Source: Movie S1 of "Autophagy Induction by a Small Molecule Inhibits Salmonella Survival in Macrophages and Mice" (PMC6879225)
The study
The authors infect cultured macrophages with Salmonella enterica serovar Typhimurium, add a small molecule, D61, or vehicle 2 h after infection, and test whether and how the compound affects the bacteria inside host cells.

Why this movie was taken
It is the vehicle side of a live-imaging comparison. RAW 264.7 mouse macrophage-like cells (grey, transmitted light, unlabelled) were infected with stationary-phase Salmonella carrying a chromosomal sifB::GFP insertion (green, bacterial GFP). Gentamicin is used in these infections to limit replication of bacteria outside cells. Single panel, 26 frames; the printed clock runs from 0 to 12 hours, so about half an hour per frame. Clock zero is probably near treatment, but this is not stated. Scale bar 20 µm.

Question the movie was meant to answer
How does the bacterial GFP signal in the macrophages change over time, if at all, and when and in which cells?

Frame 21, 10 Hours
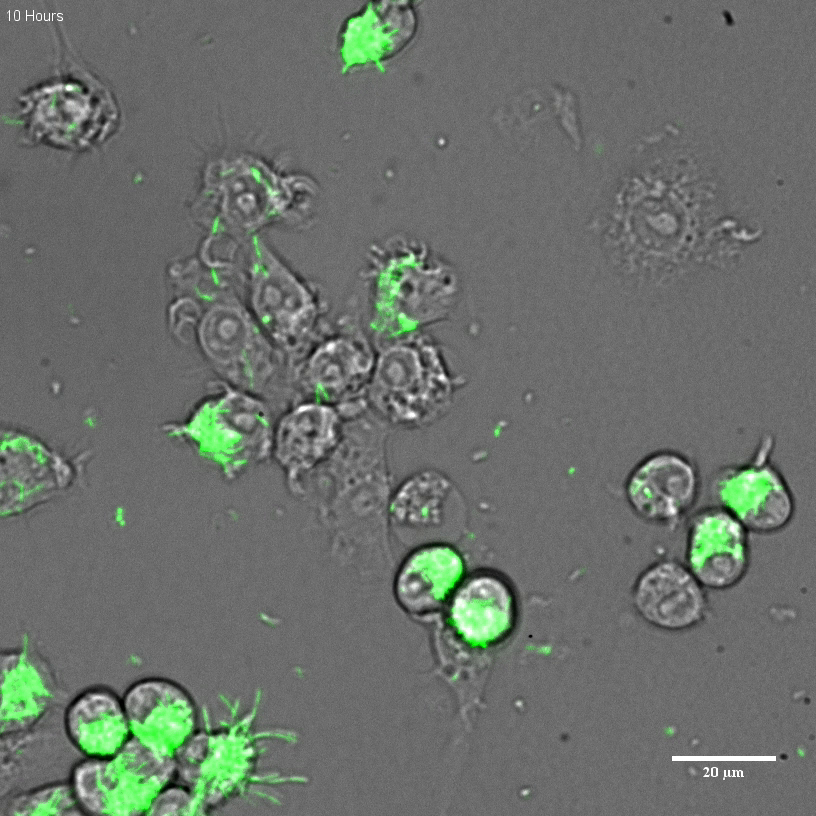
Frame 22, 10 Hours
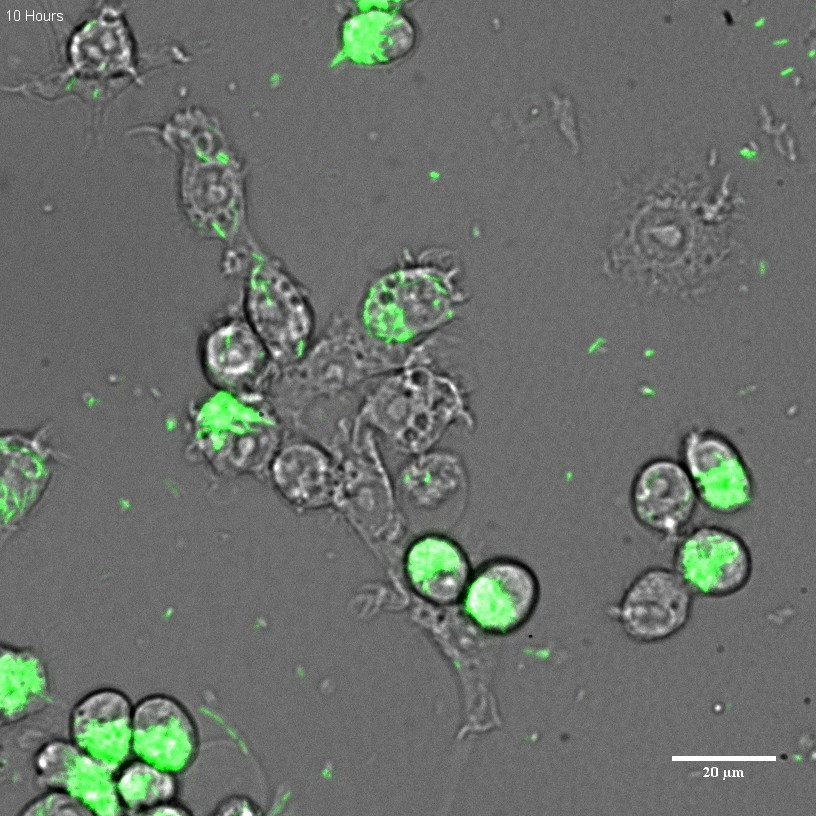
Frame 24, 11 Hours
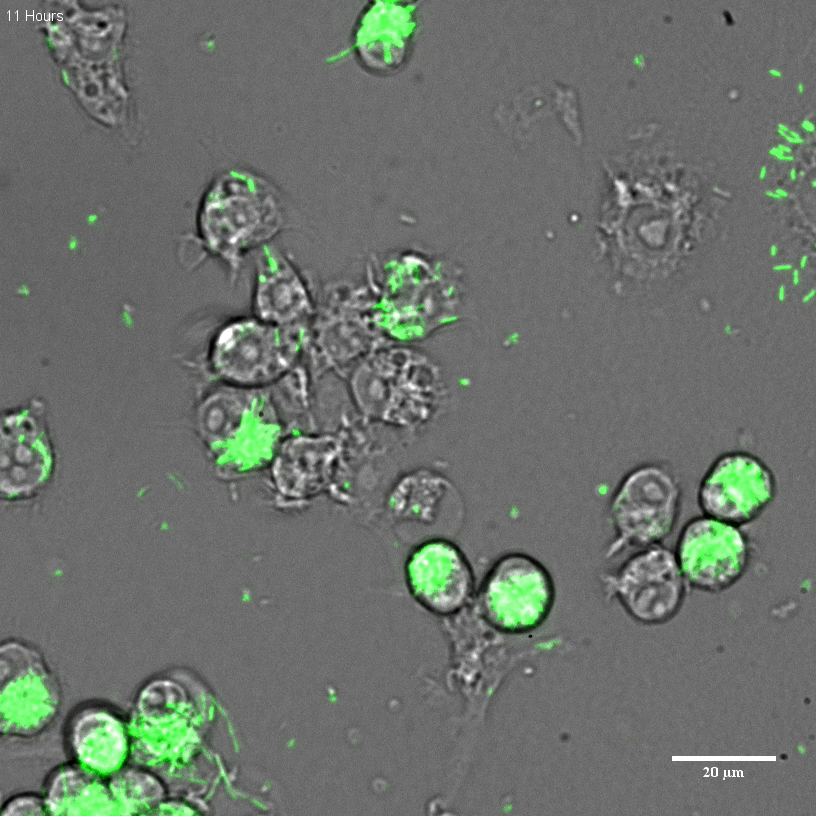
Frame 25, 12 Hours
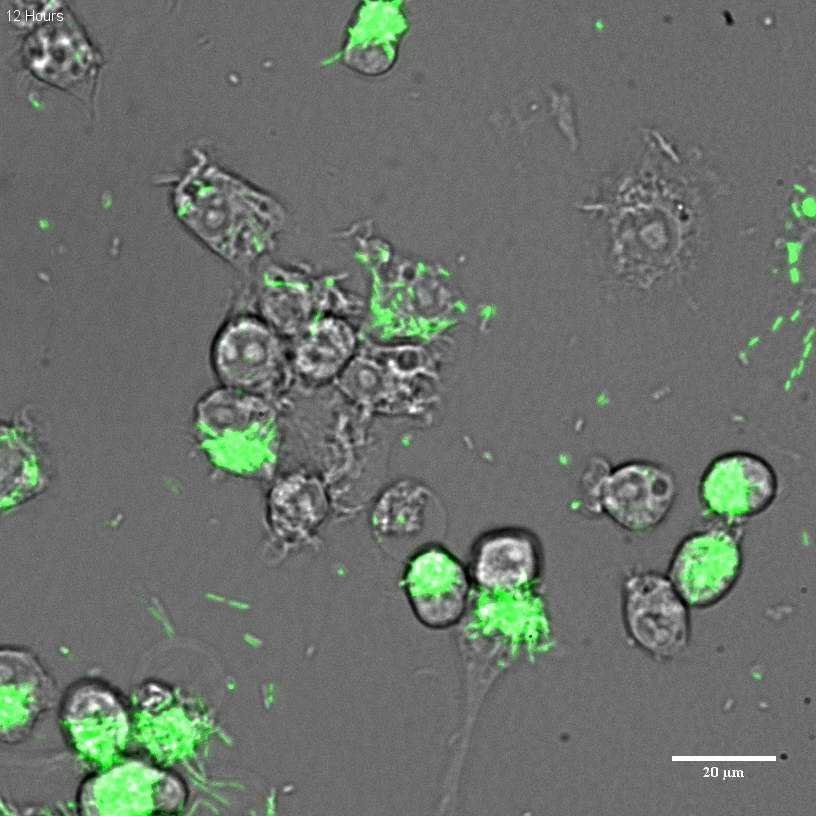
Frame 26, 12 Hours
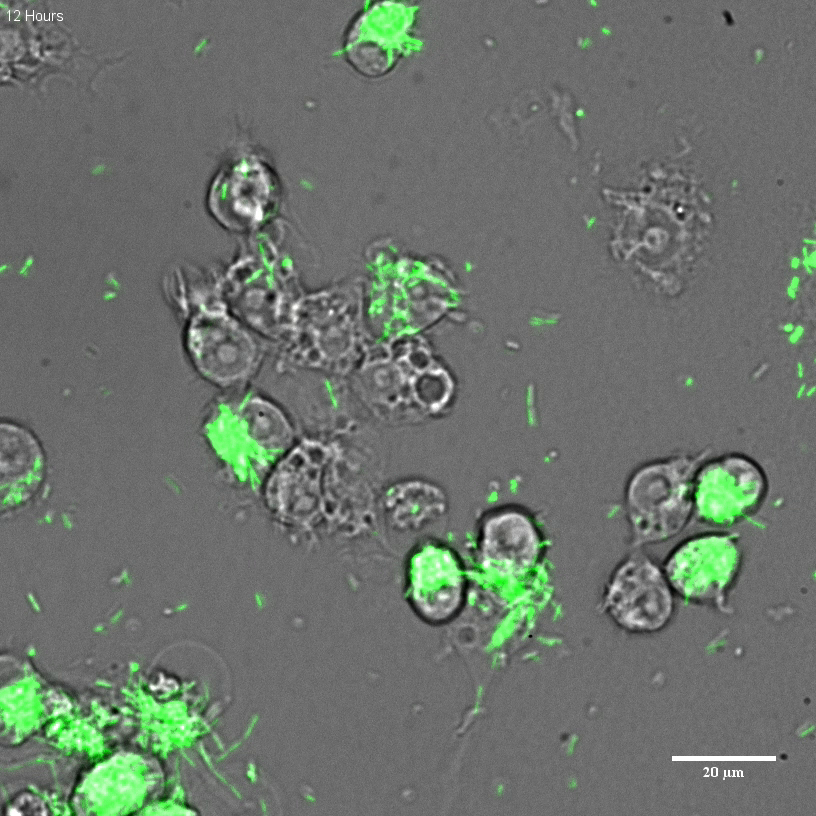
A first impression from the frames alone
A packed host's bacteria appear outside a still-rounded, GFP-free cell body within half an hour. Seen: a contained dense mass at 11 hours is replaced at 12 hours by a splayed brush of rods beside a rounded body that keeps a firm dark rim and no GFP, with rods then trailing along a flat tail. Lower-group hosts that fail instead lose their rim and gain a pale balloon-like outline. Inference: there may be two exit routes, whole-cell lysis and one-sided release in which the body persists for at least one more frame. Expulsion of live cargo by a surviving host has been described for some other pathogens, but one-sided rupture, retraction of the body away from a flattened infected region, or lysis of the tailed cell beneath would also fit.

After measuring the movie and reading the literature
Packed macrophage spills its bacteria on one side
In one macrophage, between two images about half an hour apart, a tight ball of green Salmonella becomes a splayed heap beside a small round body with almost no bacteria; the movie ends too soon, and has no death marker, to tell whether that body is dying or survives, though dying is the simpler reading.

The deciding test cannot be run: no death dye, host label, z-stack or later frame exists, so whether the focal host dies or survives is untested.

The event is real, in one host. Through frame 24 the right-hand daughter is a rounded macrophage holding one compact mass of GFP Salmonella (2,400 px; 68% of the inner ellipse). One frame later, about half an hour, rods radiate over 4,105 px below a rounded body that is 2.8% GFP-positive; in frame 26 they cover 5,431 px in ten components and some lie along the tail of the cell beneath. The body keeps a dark upper rim in both frames, 9.5 and 8.0 px against 8.2 before. Background, sibling and a fixed speck are steady, so a splice or focus change is unlikely.

A second exit route is not supported. The GFP-free body need not have been emptied: in this host and its mother cell the bacteria were packed to one side for hours, with a nucleus-like lobe on the other. The contrast with the lower group is also weaker than first described. Three packed hosts could be followed through splaying. All three show a GFP-poor lobe beside splayed rods, two of three with a firm upper rim, and the two that are not the focal cell then collapse or condense. The lower-left host has a firm rim (8.4 px) in frame 25 and has collapsed by frame 26.

Several measurements point the other way. The focal rim lasts one frame longer and is darker than lower left's; the interior does not pale; there is no balloon or condensation. Lower left is a partial match, since much of its GFP still overlaps its outline in frame 25, and lower right's rim had already weakened when its rods splayed. A fourth host (frame 21) could not be matched onward.

I therefore put one-sided rupture, seen early, at about 60%, and survival after expulsion at about 10-12%. Retraction from a flat infected region or a neighbouring cell mistaken for the body remain possible.

The D61 movie cannot test this: one large bacterial mass in one frame. The source paper uses the movie only for total GFP (Fig 1E), notes macrophage loss, and shows splayed rods in Fig 1B without comment. Late death of heavily loaded macrophages is established; non-lytic expulsion is known for other microbes with viability shown. What is left as new is a shape seen in one cell.

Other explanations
(1) One-sided or non-lytic expulsion with host survival, about 12%. For: dark rim and unpaled interior in 2 of 2 post-release frames, no balloon. Against: no division, respreading or clearly rebuilt lower edge; 2 of 2 comparison hosts failed. Test needed (death dye, later frames) cannot be run. (2) Bacteria still inside a flattened part of the same cell, about 8%. For: some rods lie along the flat tail in frame 26; a top-centre host carries protruding rods for several frames with its rim intact. Against: rods radiate past any visible outline and flank the body in frame 26. Needs z-sections. (3) The body is another cell, or the tailed cell rounded up, while the infected host lysed, about 12%. For: half-hour gaps, no host label, tailed cell's granular body thins between frames 24 and 25. Against: body count near the blebbed cell stays consistent if the body is the right daughter; tail persists. Needs a host label. (4) Lysis of the tailed cell itself, about 2%: it held only a few faint rods before. Splice, focus or encoding artefact, about 1%: background, sibling and fixed speck are steady. Remainder: unspecified.

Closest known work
Nearest, opened: PMC5097160, time-lapse of Salmonella-infected mouse macrophages with propidium iodide; replication to high loads precedes loss of membrane integrity, with much death from about 10 h in Casp1/11-/- cells with sifA mutant; notes that pyroptosis releases Salmonella. Same: heavy load then late host failure. Different: mutants and knockouts, no one-sided geometry in the passages read. What is left as new here: only the one-sided shape with a rimmed remnant, in 1 host. Opened: PMC6282021, review of host exit; lists Salmonella under programmed death and vacuole lysis, and Cryptococcus, Legionella and mycobacteria under non-lytic exit. Opened: PMC3430864, non-lytic expulsion of Candida from J774.1 macrophages in about 40 min, <1% of cases, viability shown. Opened: PMC13349091, single-cell Salmonella replication in RAW cells; no exit geometry in passages read. Abstract only: PMC2920849, Cryptococcus phagosome emptying. Searches in checks found no Salmonella report of one-sided release with a surviving macrophage; titles and abstracts of open papers only.

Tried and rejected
Rim width as a marker of a separate exit route: rejected, since 1 of 2 comparison hosts (lower left) has a firm rim beside splayed rods one frame before collapse. Summed GFP as a conservation test: uninformative, saturated overlay and spreading. All-angle radial profiles: lower side confounded by rods and neighbours, only the upper half used. D61 movie as control: not testable. Lower-group host of frame 21: splays beyond its outline, but frame 22 shows a pale balloon outline and a small rounded GFP-bearing cell that could be either its remnant or a neighbour; not counted. Upper-right scattered-rod cell: enters from the field edge, history unseen, not counted.

